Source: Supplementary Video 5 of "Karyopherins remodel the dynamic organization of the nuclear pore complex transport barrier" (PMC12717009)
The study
The authors use high-speed atomic force microscopy (HS-AFM) on nuclear pore complexes (NPCs) isolated from budding yeast, to examine the disordered FG-repeat domains that project from the pore scaffold into the central channel.

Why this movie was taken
It shows one pore from the ΔFG mutant, in which FG repeats are deleted from several nucleoporins, leaving mainly GLFG-type domains. The pore is classed as -CP, meaning no detectable central plug. It sits in buffer on silane-treated mica. There are no fluorescent markers: colour is surface height relative to the scaffold, from -20 nm (dark blue/black, low) to 5 nm (white, high). Single top view, cropped from a 79 x 79 nm scan, smoothed and enlarged; 150 ms per frame, played in real time, clock in seconds. Pixels are scanned one after another, so fast motion can distort an image. Scale bar 10 nm.

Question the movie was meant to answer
What does the surface inside the channel of this mutant pore look like, and how, if at all, does it change over time?

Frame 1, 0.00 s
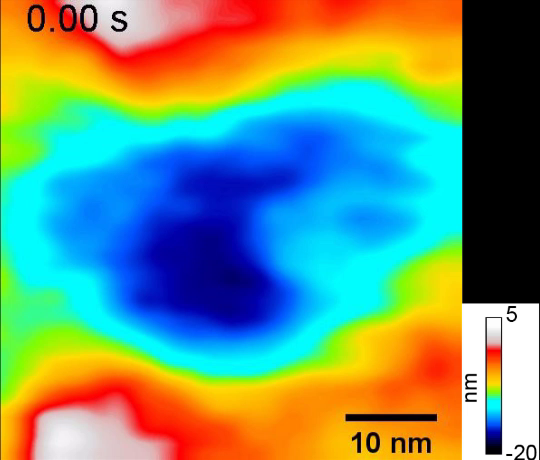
The yeast nuclear pore complex is a ring-shaped protein scaffold that spans the nuclear envelope, with disordered FG-repeat domains tethered around its central channel. In cells, these flexible chains hold back large inert molecules, while transport receptors bind the FG motifs transiently and carry cargo across. In this ΔFG pore several FG domains are missing, leaving mainly the more cohesive GLFG type. The HS-AFM tip reads surface height every 150 ms, so the movie asks whether the remaining chains form a fixed lining, a closed meshwork or a shifting surface.

At the start the channel is only partly filled. The scaffold rim stands highest, uneven and with two especially tall masses, around an opening roughly 30 by 45-50 nm. Inside, the surface drops to about 16-18 nm below the scaffold in an off-centre hollow some 15 nm across, with no raised plug, as expected for a -CP pore. From the flank away from the tall masses, a shelf of intermediate height bulges toward the hollow, giving it a curved outline. This shelf is probably GLFG chains gathered near their anchors, although fixed scaffold could look the same in one frame. The tip resolves no single chains, and the hollow may be deeper than it can reach.

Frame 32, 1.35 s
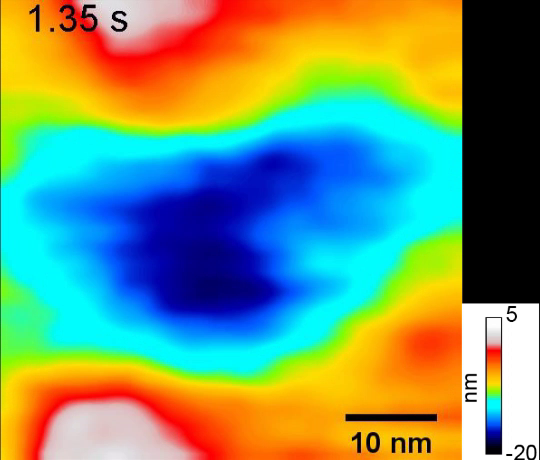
The lining of this channel keeps rearranging while the scaffold broadly holds its form, which favours mobile FG chains over fixed scaffold as the source of much of the shelf. The hollow shrinks by 0.30 s. By 0.60 s it branches into the flank where the shelf stood, as that surface drops by about 2 nm, and one frame later, at 0.75 s, the shelf is back at its first height. At 1.05 s the lowest point lies closer to the opposite rim and its former site has risen slightly. By 1.35 s a broad hollow has reopened near its starting place. The tall rim masses shift sideways by up to 2-3 nm, but drift of that size cannot drop and restore the shelf.

The movement is back and forth, with no net filling and no lasting plug. Single FG chains are known to move far faster than 150 ms, so these changes probably reflect groups of GLFG chains loosely gathering and separating around their anchors. Tip contact or scan distortion may contribute to the ragged edges.

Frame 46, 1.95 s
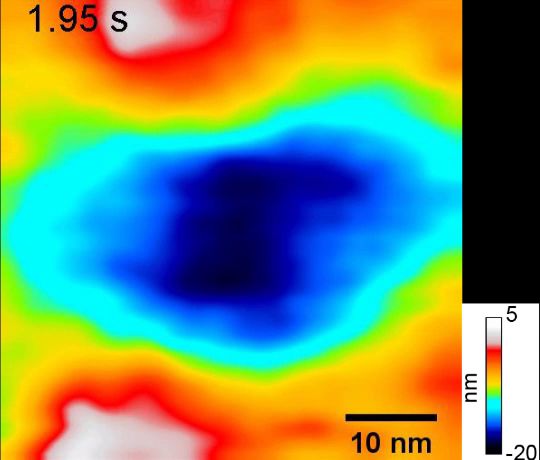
The GLFG chains keep reshaping the channel lining without closing it, and the deep hollow persists and grows deeper, its centre now about 1 nm below its level of the first second. At 1.50 s it sits mainly near one rim, with a separate shallower arm reaching along the opposite side. At 1.65 s a faint ridge divides it into two basins, level with a narrow wedge of higher surface from the shelf flank. By 1.80 s the deepest part is one compact spot nearer that flank, and by 1.95 s it is a trough about 15 nm long across the channel's short axis. The shelf ends 1-2 nm lower than at 1.35 s.

The rim masses also shift by about 2 nm, so drift may account for much of the hollow's sideways displacement, but not for its splitting and merging. Chains probably make brief cohesive contacts and release them before a stable plug forms. The ridge lasts only one frame and runs along the scan lines, so it could be a scanning effect rather than a true bridge.

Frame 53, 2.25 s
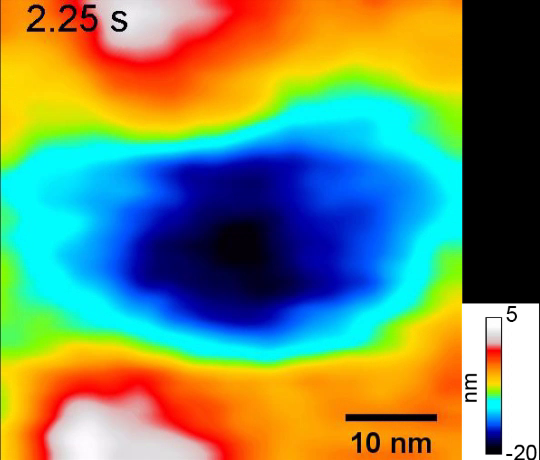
The GLFG chains now leave the middle of the channel more open, so the lining swings toward openness rather than building a plug. At 2.10 s two narrow tongues of higher surface reach in from the shelf flank, and the deepest point moves to the channel's middle. By 2.25 s these tongues have largely withdrawn: the hollow widens at mid-channel from about 14 to 20 nm, and its centre drops by roughly 2 nm, reaching the bottom of the height scale over a spot 4-5 nm across, so its true depth there is unknown. Meanwhile, the arm that lay along one rim at 1.95 s has partly filled, so this is partly a redistribution rather than uniform clearing.

The tall rim masses change little and do not sink, which argues against a simple height offset. Groups of chains probably drew back toward their anchors on the shelf flank while others spread elsewhere. The tongues run along the scan lines and could be chains moving mid-scan. With the centre this low, the tip may simply have slipped deeper between chains.

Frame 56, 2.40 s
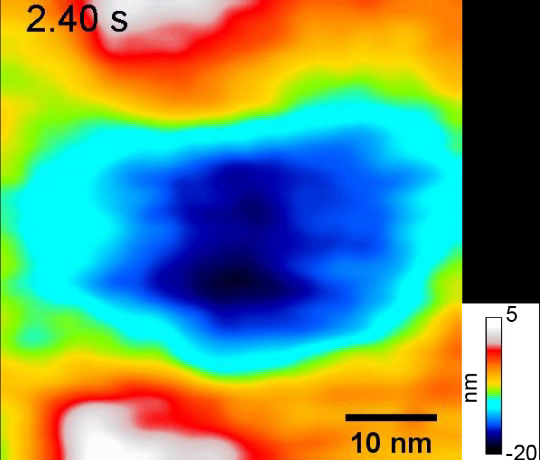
The opening seen at 2.25 s lasts no more than a frame: the GLFG chains spread back over the channel, and the lining rises again without forming a plug. By 2.40 s the deep hollow has narrowed at mid-channel from about 20 to roughly 10-13 nm. The surface has risen on both flanks, including the side nearer the tall masses, so the shelf flank is not the only mobile part of the lining. The former low point at the centre rises by about 2-3 nm, and the deepest spot now lies some 4 nm closer to one rim, with a short tongue from the shelf flank beside it.

The tall rim masses shift by about 1 nm, so drift or scan distortion may contribute to the displacement, but simple drift would not narrow the hollow from both sides. Chains anchored around the channel probably relaxed inward again, giving up this wider arrangement within 150 ms. Less tip penetration could also make the centre look higher.

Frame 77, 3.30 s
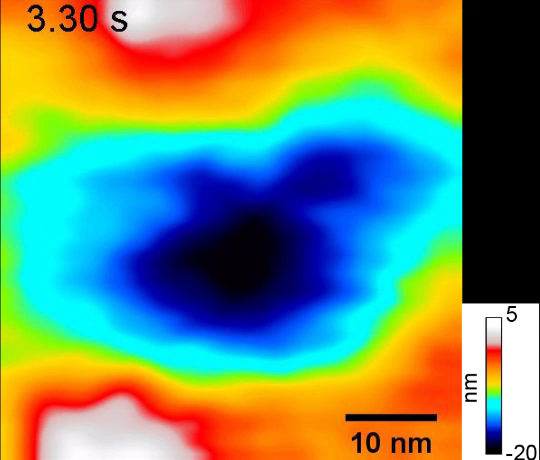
The GLFG chains leave a low centre that now lasts longer and covers more area than the one-frame opening at 2.25 s, while the lining around it keeps moving. At 2.70 s a tongue of higher surface from the shelf flank cuts off a shallower arm along one rim, but it has withdrawn by 2.85 s. The central low spot is about 4 nm across at 3.00 s. It then deepens to the bottom of the height scale, as at 2.25 s, and spreads over about 7-8 nm at 3.15 s and 8-9 nm at 3.30 s, so its true depth is unknown. By then, a small bulge from one rim partly separates a shallower basin beside the shelf flank.

The tall masses shift by up to about 2 nm but do not sink, and parts of the lining edge rise, so a uniform height offset is unlikely. Chains probably gathered toward the walls, though deeper tip penetration could contribute. An open centre can therefore outlast a single frame even while its surroundings change.

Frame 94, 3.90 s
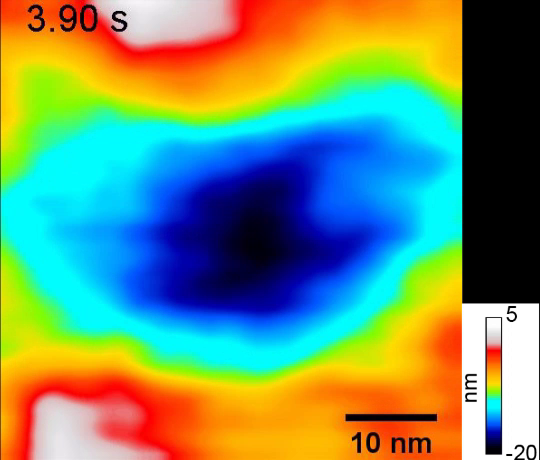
The channel keeps its low centre while the GLFG lining around it rearranges, so the chains are not all moving in step. The centre becomes slightly shallower at 3.45 s, with the deepest spot only about 5-6 nm across. It drops back to the bottom of the scale at 3.60 and 3.75 s, then shrinks again to about 5 nm at 3.90 s as it stretches toward one rim. The side basin near the shelf flank narrows at 3.60 s beside a wedge of higher surface, reopens at 3.75 s, and has mostly filled by 3.90 s. Just beside it, a new low arm opens toward that flank.

This paired rise and fall, a few nanometres each, looks like chains shifting sideways rather than leaving the channel. Probably the GLFG contacts near the wall break and re-form while the centre stays sparsely occupied. The tall rim masses also change outline, so scan distortion may shape part of the pattern, but simple drift would not fill one basin while opening another.

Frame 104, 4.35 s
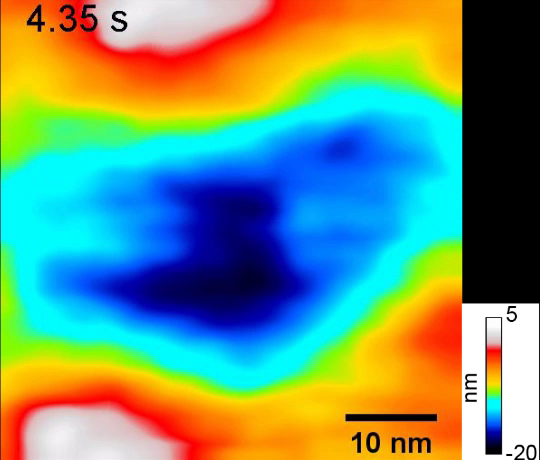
The GLFG chains shift the channel's open space from the shelf flank toward the side with the tall masses, without closing it. By 4.05 s, the arm that opened toward the shelf flank has filled, rising a few nanometres, while a basin deepens beside it near one rim. This basin joins the central hollow more broadly at 4.20 s, then shrinks to a small, shallow spot by 4.35 s. Meanwhile, a trough lengthens along the opposite rim toward the tall masses, and the deepest spot ends about 4 nm closer to that rim.

Chains on the shelf flank have probably spread inward as others drew back across the channel, so local crowding shifts while overall occupancy changes little. The deepest point becomes slightly shallower and moves, so the sparsely occupied centre I described is less fixed than I implied. The rim shifts by 1-2 nm, so drift explains part of the displacement but not the basin's filling. The trough runs along the scan lines, which may exaggerate its length.

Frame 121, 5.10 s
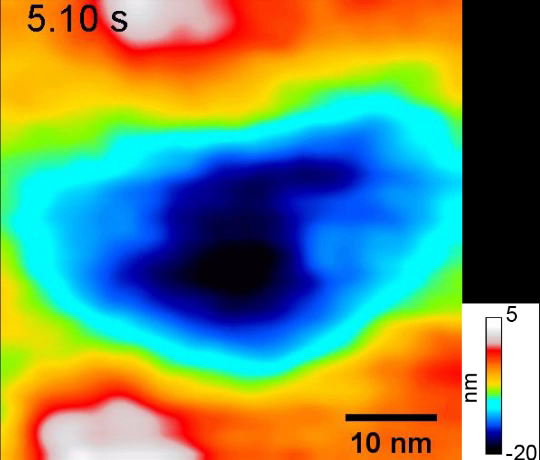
The GLFG chains again leave a deep, sparsely occupied centre, while the lining beside the shelf flank keeps opening and filling. By 4.50 s the trough toward the tall masses has shortened, and the surface along one rim near the shelf flank drops by 1-2 nm. This low arm narrows into a basin at 4.65-4.80 s, mostly fills by 4.95 s, and reopens at 5.10 s, joined to the central hollow. The centre reaches the bottom of the height scale over a small spot at 4.65 s, and by 5.10 s that saturated area spans about 8-9 by 5 nm, much like the opening at 3.30 s.

The chains probably fluctuate around a preferred arrangement, thin at the centre and denser near their anchors, with wall contacts exchanging faster than the centre changes. The narrow low streak at 4.95 s follows the scan lines and may be a scanning effect. Deeper tip penetration could enlarge the low centre, but a rim shift of about 1 nm would not make the arm fill and reopen.

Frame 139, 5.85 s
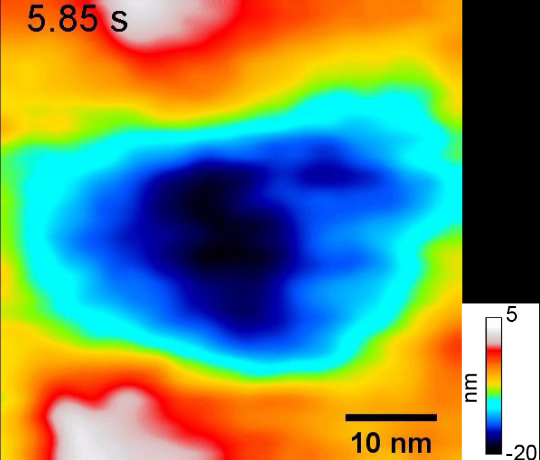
The GLFG chains open the centre of the channel to its widest yet, then shift that open space toward the tall masses within one frame. At 5.25 s the low centre breaks into two small spots, which merge again by 5.40 s. The area at the bottom of the height scale is about 8 nm across at 5.55 s and 9-10 nm at 5.70 s. By 5.85 s it shrinks to small patches, while the lining on the shelf flank rises by up to 3 nm and advances roughly 5-7 nm inward, isolating a shallower basin there. On the opposite side the surface drops by about 2 nm and the hollow extends some 3-4 nm toward the tall masses. No plug forms.

Groups of chains probably gathered toward the walls over several frames, then spread inward from the shelf flank as others drew back across the channel. The tall masses move by less than 1 nm in that last frame, too little to explain the advance. Tip penetration could exaggerate the opening, and the layered patches at 5.85 s follow the scan lines. The centre too can therefore change within 150 ms, although it often keeps its depth for longer.

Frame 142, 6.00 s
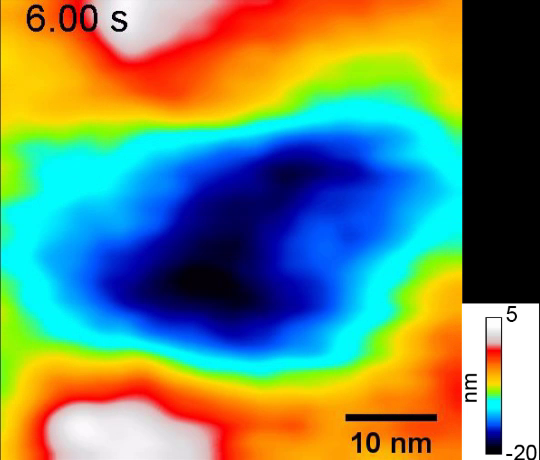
The GLFG chains undo the partition they formed at 5.85 s and redistribute the open space diagonally across the channel, without building a plug. By 6.00 s the surface separating the shelf-flank basin from the central hollow has dropped by a few nanometres, so the two join in one continuous trough. At the same time, the lining along the rim on the side of the tall masses rises by about 3-4 nm where the hollow had been deep, while the surface near the opposite rim falls. The area at the bottom of the height scale becomes a single spot roughly 7 by 3 nm, lying about 3-5 nm closer to that rim.

Chains bridging the basin's edge probably let go as others spread inward from the wall. A bulge from the shelf flank persists, so some local crowding outlasts a frame. The tall masses shift by only 1-2 nm, so drift may contribute to the displacement but would not fill one area while joining others.

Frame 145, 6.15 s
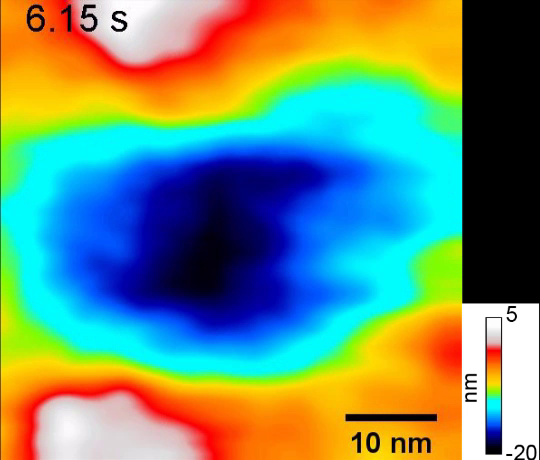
The GLFG lining toward the tall masses thins while the shelf flank thickens slightly, so the diagonal trough of 6.00 s lasts only one frame. By 6.15 s the mid-channel surface on the tall-mass side drops by up to about 2 nm. On the shelf flank the bulge is broader but only about 1 nm higher, enough to draw back the hollow's outer slope by 4-5 nm while its deepest part keeps its edge there. The deepest spot turns from lying along the channel to a slot across its short axis, with about 6 nm near the bottom of the height scale. No plug forms.

The bulge, present in three frames since 5.85 s, may be a cluster of chains held together by many weak contacts, but so small a change is close to the frame-to-frame variation of the lining. The lower tall mass shifts by about 2 nm in the same direction as the hollow, so drift accounts for part of the displacement, though not for the drop itself. The bulge's ragged, finger-like edge follows the scan lines and may reflect motion during scanning.

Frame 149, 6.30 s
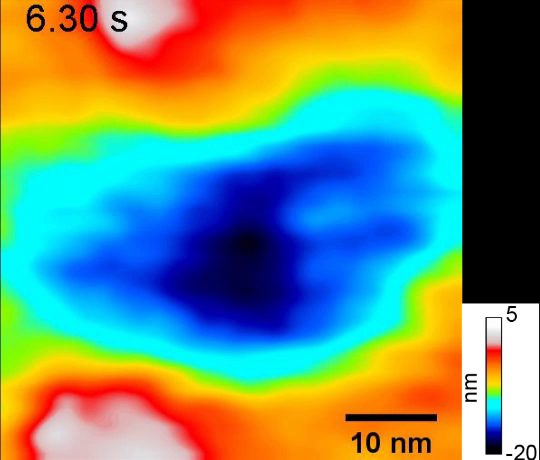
The GLFG chains reverse the pattern of 6.15 s: the lining toward the tall masses crowds inward while the shelf-flank bulge loosens a little. By 6.30 s the surface on the tall-mass side rises by up to nearly 3 nm, and the deep hollow's edge there advances roughly 4-8 nm toward the centre. On the shelf flank, parts of the broad bulge have dropped by 1-2 nm, leaving a small, slightly raised island between two shallow troughs. The deepest area shrinks from a long slot to a spot about 3 nm across, some 4 nm nearer the shelf flank, without a plug forming.

Chains on the tall-mass side probably spread inward while some of the bulge's chains lost weak contacts. The tall masses move by 1 nm or less, too little to explain the edge's advance. The shallow troughs follow the scan lines, and less tip penetration could help shrink the deepest spot.

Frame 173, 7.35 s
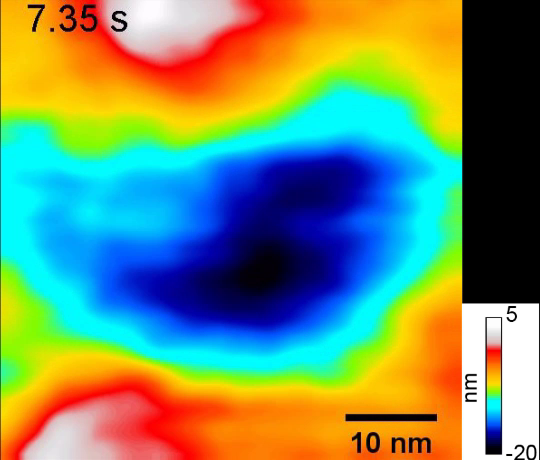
The GLFG chains on the shelf flank gather and disperse at much the same place, and at 7.05 s the centre itself briefly fills. The bulge, low at 6.45 s as a deep basin opens beside it, returns at 6.60 s and forms a smooth lobe at 6.75 s. By 6.90 s the lobe has largely gone and a low wedge runs through its site. At 7.05 s the mid-channel surface rises by 2-3 nm, mainly on the side of the tall masses, and leaves only a narrow, shallower trough. It drops by nearly 3 nm at 7.20 s, when the centre bottoms out on the height scale as a round spot about 6-7 nm across, with a small separate basin near one rim. By 7.35 s the spot has shrunk to about 5 nm, that basin has deepened and joined it, and a trough runs toward the tall masses.

The lobe's return probably reflects where chains are anchored. The one-frame filling suggests that chains from the other side can also cover the centre and let go, without forming a plug, although a frame with less tip penetration would look similar. The scaffold's mean height stays within about 0.5 nm, so a height offset does not explain it.

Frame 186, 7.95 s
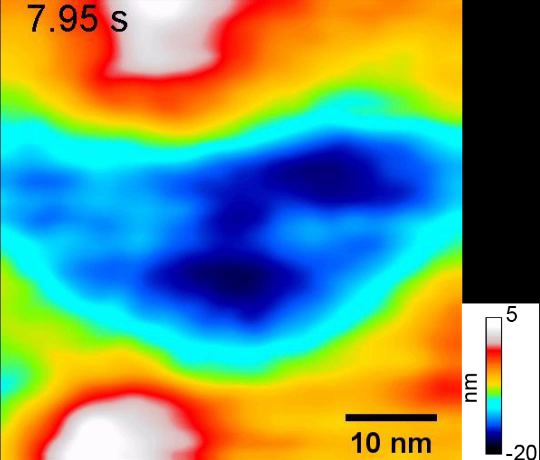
The GLFG chains on the shelf flank crowd inward, draw back and crowd inward again, and the second advance nearly divides the deep hollow. At 7.50 s the lining on that flank rises and the deepest spot lies about 3 nm closer to the tall masses. A rounded bulge stands at mid-channel by 7.65 s as the centre becomes slightly shallower. By 7.80 s the bulge has mostly sunk and the centre again reaches the bottom of the height scale. At 7.95 s a tongue, several nanometres higher than the surface it replaces, reaches about 10 nm inward, leaving two basins joined by a shallower neck. No plug forms.

This recurrence supports chains anchored on that flank, which probably gather through brief cohesive contacts. Shallow lows toward the tall masses suggest some thinning there. Both masses change outline by 2-3 nm at 7.95 s, and the tongue follows the scan lines, so distortion may exaggerate its length; drift alone would not split the hollow.

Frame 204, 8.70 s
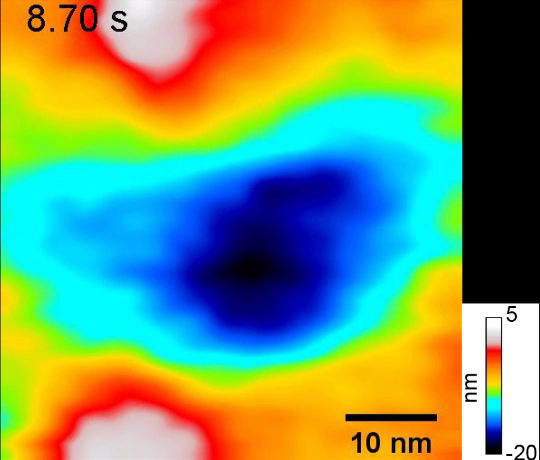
The GLFG chains fail to hold the near-division of 7.95 s, and the channel returns to one deep, central opening. At 8.10 s both basins shrink and become shallower as the surface from the shelf flank spreads between them. By 8.25 s this barrier drops by a few nanometres and the centre deepens close to the bottom of the height scale. A faint, shallower saddle partly separates the basin near one rim at 8.40 s, but a continuous trough crosses the short axis by 8.55 s. At 8.70 s the deepest spot is central, about 6 by 3 nm, while the lining rises at both ends of the channel.

Chains probably released contacts in mid-channel and crowded nearer the walls, so open space was concentrated rather than simply gained. The return to a low centre supports a preferred arrangement that fluctuations disturb only briefly. The tall masses also look 1-2 nm lower, so a height offset may deepen the centre slightly, but would not raise the ends.

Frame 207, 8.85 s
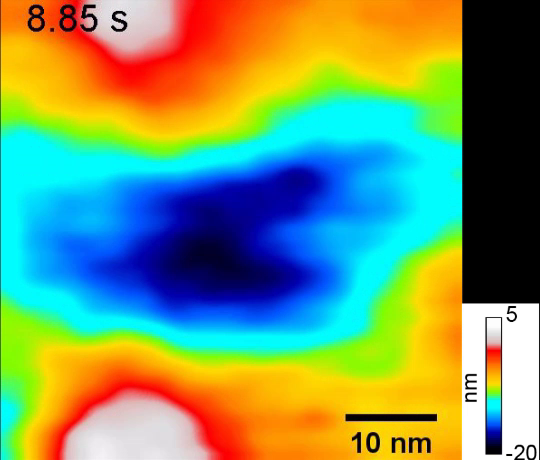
The GLFG chains on the shelf flank crowd inward again while the lining toward the tall masses thins, so the compact central opening of 8.70 s is redistributed within one frame. By 8.85 s a wedge from the shelf flank, about 2 nm higher than the surface it replaces, pushes the deep hollow's mid-channel edge back by about 6-7 nm. It leaves two low arms that stay joined. On the opposite side, the surface drops by 2-3 nm and the hollow extends roughly 6-9 nm toward the tall masses. The deepest spot moves about 4 nm the same way and becomes slightly shallower. No plug forms.

The wedge rises where earlier bulges and tongues did, which supports a local group of anchored chains that probably gathers and loosens repeatedly. The upper tall mass shifts by 1-2 nm in the hollow's direction and the lower one by about 1 nm the other way, so scan distortion may add to the displacement, but would not notch the hollow on one side only.

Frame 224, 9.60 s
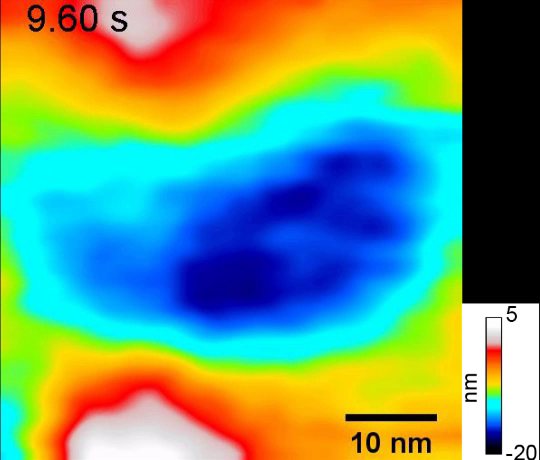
The GLFG chains reverse the arrangement of 8.85 s: the shelf-flank lining thins while the lining toward the tall masses thickens, leaving a broader, shallower, patchy opening. The wedge subsides by 9.00 s, but intermediate surface cuts off a small basin near one rim through 9.15 s, when the main low spot is deepest. That barrier drops by 9.30 s as the surface toward the tall masses rises by nearly 2 nm, and a diagonal trough forms by 9.45 s. By 9.60 s the surface on the shelf flank is about 2 nm lower than at 8.85 s and the low region reaches about 7 nm farther into that flank, broken into several patches around a small ridge. The centre is now as shallow as in the first second of the movie.

The shelf-flank chains probably lost contacts and spread out as others crowded inward opposite. The tall masses shift by about 1 nm, too little to explain the new patches, but the scaffold rim beside the shelf flank reads up to 2 nm lower by 9.45-9.60 s, so a tilt or a change in the scaffold may contribute on that side. Bands along the scan lines at 9.30 s may reflect motion during scanning, and shallower tip penetration could raise the deepest point.

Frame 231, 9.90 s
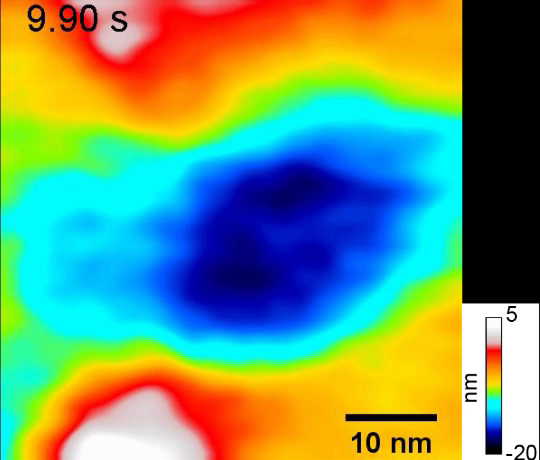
The GLFG chains clear the patchy barriers from mid-channel and crowd a little further toward the tall masses, so the opening becomes more continuous and slightly deeper. By 9.75 s the small ridge has sunk and the patches merge into one diagonal trough, while the lining toward the tall masses rises by 1-2 nm and the surface along one rim near the shelf flank also rises. By 9.90 s that rim-side surface has dropped again and the hollow broadens to roughly 18 by 16 nm. Two deepest spots, about 9-10 nm apart, lie about 0.5-1 nm lower than the previous minimum, with a slightly shallower saddle between them. No plug forms.

Chains in mid-channel probably released contacts and gathered toward the walls, particularly beside the tall masses. Both spots remain about 2 nm above the bottom of the height scale, so the deep, single centre of the middle of the movie has not returned. The tall masses shift by about 1 nm and deeper tip penetration could contribute, but neither alone explains the lining rising on one side as the middle falls.

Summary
The nuclear pore's scaffold holds disordered FG chains by one end around a central channel, where in cells they block large inert molecules but let transport receptors pass. In this ΔFG pore the remaining, mainly GLFG chains kept reshaping the lining for 9.9 s without building a lasting plug. An off-centre hollow beside a shelf at 0.00 s branched and re-formed by 1.35 s. The centre then deepened: it touched the bottom of the height scale at 2.25 s, did so in many frames from 3.15 to 7.80 s, was widest at 5.70 s, and last did so clearly at 8.70 s. It filled for one frame at 7.05 s. Surface from the shelf flank advanced and withdrew, isolating a basin at 5.85 s and nearly dividing the hollow at 7.95 s. By 9.90 s the opening was broad, with two shallower low spots. The scaffold kept its general form, shifting by 1-3 nm, with one stretch of rim up to 2 nm lower after 8.85 s. Groups of chains probably make weak cohesive contacts and release them.

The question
The channel surface is an uneven, shifting lining around a persistent low region, not a fixed wall or closed meshwork. Once frames are aligned on the scaffold, 4-nm patches of lining change by about 0.9-1 nm from frame to frame, against 0.5-0.6 nm on most of the scaffold, with local jumps of 2-3 nm. So the extra motion is real but modest. The pattern is mostly forgotten within about half a second. Compare 0.00, 3.30, 5.70, 7.05, 7.95 and 9.90 s. The companion plug-containing ΔFG pore shows a raised central mass that this pore never shows. The movie only partly answers how the change arises: single chains are not resolved, depth is unknown where the scale saturates, and drift, scan distortion and tip contact contribute. One mutant pore cannot show what the deletion changes.

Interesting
Raised surface recurs on the shelf flank (0.00, 0.75, 5.85, 6.75, 7.95, 8.85 s), among the lining's most changeable places. This could mark a dense or especially cohesive group of anchored chains. I am moderately confident in the recurrence, less in the cause. Deleting individual GLFG domains would test it.

The centre sank by about 2 nm over the first 3-6 s and returned to its starting level by the end, while the mean scaffold height stayed within about 0.5 nm. The chains may have slowly thinned and refilled the middle, or the tip may have reached deeper for a while. My confidence in the change is moderate, in its cause low. Repeats at varied tip force would separate these.

The two sides of the channel sometimes change oppositely (5.85, 8.85, 9.30 s), but over the whole movie their changes are uncorrelated, so steady exchange of chains across the channel is not supported.

Low centres and bulges can span several 150 ms frames, although in simulations the FG meshwork refills a cavity within microseconds (PMC4965864). Collective, metastable arrangements, proposed from AFM of other pores (PMC6238600), could slow the lining, or sparse sampling could create apparent states. Faster line scans and mutations weakening GLFG cohesion would help.

